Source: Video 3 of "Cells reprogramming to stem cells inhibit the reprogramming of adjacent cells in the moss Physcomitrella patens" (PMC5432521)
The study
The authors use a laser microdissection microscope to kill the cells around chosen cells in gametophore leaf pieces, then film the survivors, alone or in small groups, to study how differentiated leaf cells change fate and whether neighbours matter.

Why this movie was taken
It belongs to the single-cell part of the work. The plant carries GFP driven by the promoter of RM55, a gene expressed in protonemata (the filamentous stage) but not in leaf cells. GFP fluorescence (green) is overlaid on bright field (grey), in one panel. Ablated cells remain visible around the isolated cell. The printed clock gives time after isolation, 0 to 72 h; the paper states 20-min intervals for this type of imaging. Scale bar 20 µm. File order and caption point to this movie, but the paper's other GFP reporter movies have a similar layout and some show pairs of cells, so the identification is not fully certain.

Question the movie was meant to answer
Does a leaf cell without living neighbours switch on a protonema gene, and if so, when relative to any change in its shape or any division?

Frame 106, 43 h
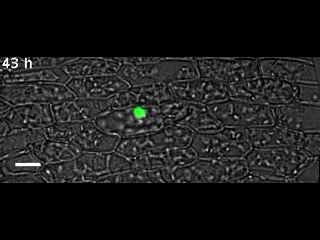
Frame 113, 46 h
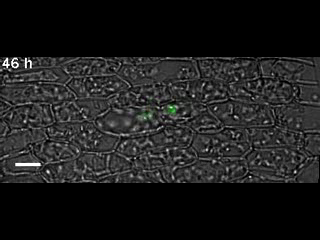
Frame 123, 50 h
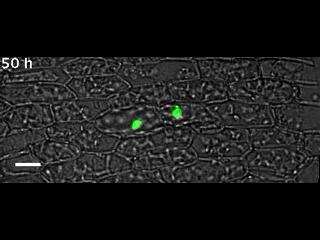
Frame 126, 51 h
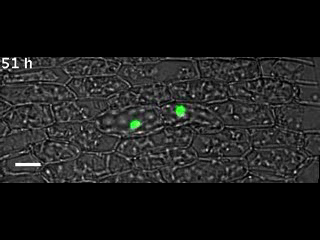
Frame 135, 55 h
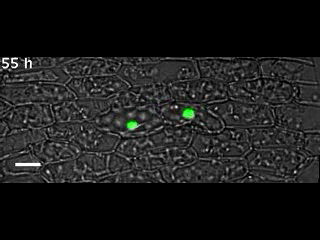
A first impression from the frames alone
The outgrowth fills one dead neighbour's outline and reshapes its far wall instead of emerging free. Seen: from 41 h the neighbour's fixed contents vanish from the shared wall outward, the new cell takes over its outline, and by 53-55 h the slanting far end becomes a smooth dome and stops advancing. Established: leaf cells reprogrammed in cut leaves normally grow out as free tip-growing filaments. Inference: an ablated cell may act as a mould that both permits growth (lost turgor, weakened shared wall) and limits it. The cell may either have breached the shared wall and grown inside the lumen, or slid over or under the dead cell. Growth inside a dead lumen would be an unusual route for a moss cell and would make the ablation pattern a hidden influence on growth direction and final shape.

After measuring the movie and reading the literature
Regrowing moss cell fills its dead neighbour's outline
In this one film a surviving moss leaf cell sends its outgrowth into the outline of one dead neighbour, swells to fill it, pushes that cell's far wall out by roughly 1 to 3 micrometres and then stays there until the film ends; whether the wall is what stops it is untested.

When every neighbour of a moss leaf cell is killed by laser, the survivor turns into a filament stem cell and begins tip growth. Here the new growth takes over the outline of one dead neighbour. The pixels bear this out. The neighbour's contents are fixed (r about 0.98-0.99) until frame 101; then the pattern is lost from the shared wall outward, the changed part rising from 0.10 at frame 102 to 0.57 at 114 and 0.99 at 132. A narrow tongue comes first, then sideways swelling to the neighbour's lower wall. The slanting far wall moves out by about 1.5-2.8 µm at peak and stays displaced, though single-frame readings at its lower part are noisy. It stays slanted; 'smooth dome' is too strong.

An outline is filled in 4 of the 6 movies seen: this one and Videos 2, 6 and 7. Video 1, with neighbours scraped away, grows free, and Video 4 is unclear. A lasting standstill at an outline end appears in only two, this one and Video 2.

Three things are untested or count against the wider idea. Depth: all images are single-plane bright field. The old contents leave no trace in the filled area (correlation -0.05), but a positive control shows that contents blurred by 2 px would escape this test, so growth above or below remains possible. Cause of the stop: nobody opened the far wall. And Supplementary Fig. 1 shows a laser-isolated cell whose filament, at 3 days, runs about two cell lengths to the edge and later makes a whole plant. A dead cell's far wall is therefore not a general limit; here it may be a delay or a coincidence.

The best reading is growth inside the dead lumen, whose walls guide and shape the outgrowth. The displaced wall and the dead remnant shifted outward in Video 7 favour it. Breach of the shared wall and the role of lost turgor are inference.

The source paper prints this cell in Fig. 2b and similar ones in Figs 1b, 2a, 3b-d, 5a and 5b, counted as tip growth, without comment on the route in the text read. Moss filaments are already known to deform to narrow artificial channels (PMC5431147). What remains new is small: in these films a killed neighbour can serve as that channel. Its use is as a caution that the ablation pattern may bias where early protrusions go.

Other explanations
1. Outgrowth slides over or under the dead neighbour (about 25%). For: no depth information; Video 4's bulb looks out of focus; the residual test cannot see defocused contents. Against: it fits the outline, the far wall is displaced, the Video 7 remnant is moved.
2. The stop is an ordinary pause of the cell or of this film's length, not caused by the wall (about 65%). For: Supplementary Fig. 1 filament is about two cells long at 3 days; Video 7 leaves by the edge; in the main movie and Video 2 the standing cell still divides. Against: both standstills coincide with an outline end (2 of 2).
3. Neighbour was alive or revived (under 3%). Against: contents fixed at r about 0.98-0.99 until overrun; the new nucleus comes from a visible division of the survivor.
4. Focus or display artefact (under 2%). Against: tissue around is unchanged, and the only step is at frames 63-64.

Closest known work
Nearest opened: PMC5431147 (in passages). Moss protonemata, like pollen tubes and root hairs, deform to grow in narrow microchannels. Same: a confined tip-growing cell of this moss takes its container's shape. Different: artificial channels; no dead cell. Left as new: only that a killed leaf cell's outline serves as the container, with the far wall measurably moved (1 movie).
PMC5432521 (source, opened): same cells printed without comment.
PMC6511839 (opened in passages): reprogramming at a cut; passages seen do not mention growth into dead neighbours.
PMC6506278, PMC6900583 (abstract openings only): Arabidopsis root cells beside laser-killed cells restore the pattern.
PMC12316476 (abstract opening only): moss cells facing wounded cells reprogramme; no route given.

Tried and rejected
'Far wall as a general limit': narrowed after Supplementary Fig. 1.
Contents pushed ahead of the tip in the main movie: patch matches decay (r 0.5-0.8) with at most 0.7 px along the axis before losing the match; no claim.
Residual-trace test: negative, and blind to contents blurred by 2 px.
Automatic front: saturates in the main movie at the moving wall; useless in Video 7.
First wall-ridge picker locked onto a fixed band at 5.5 px; replaced by the dark line.
Five literature searches; no returned title or abstract opening describes moss outgrowths entering killed neighbours.

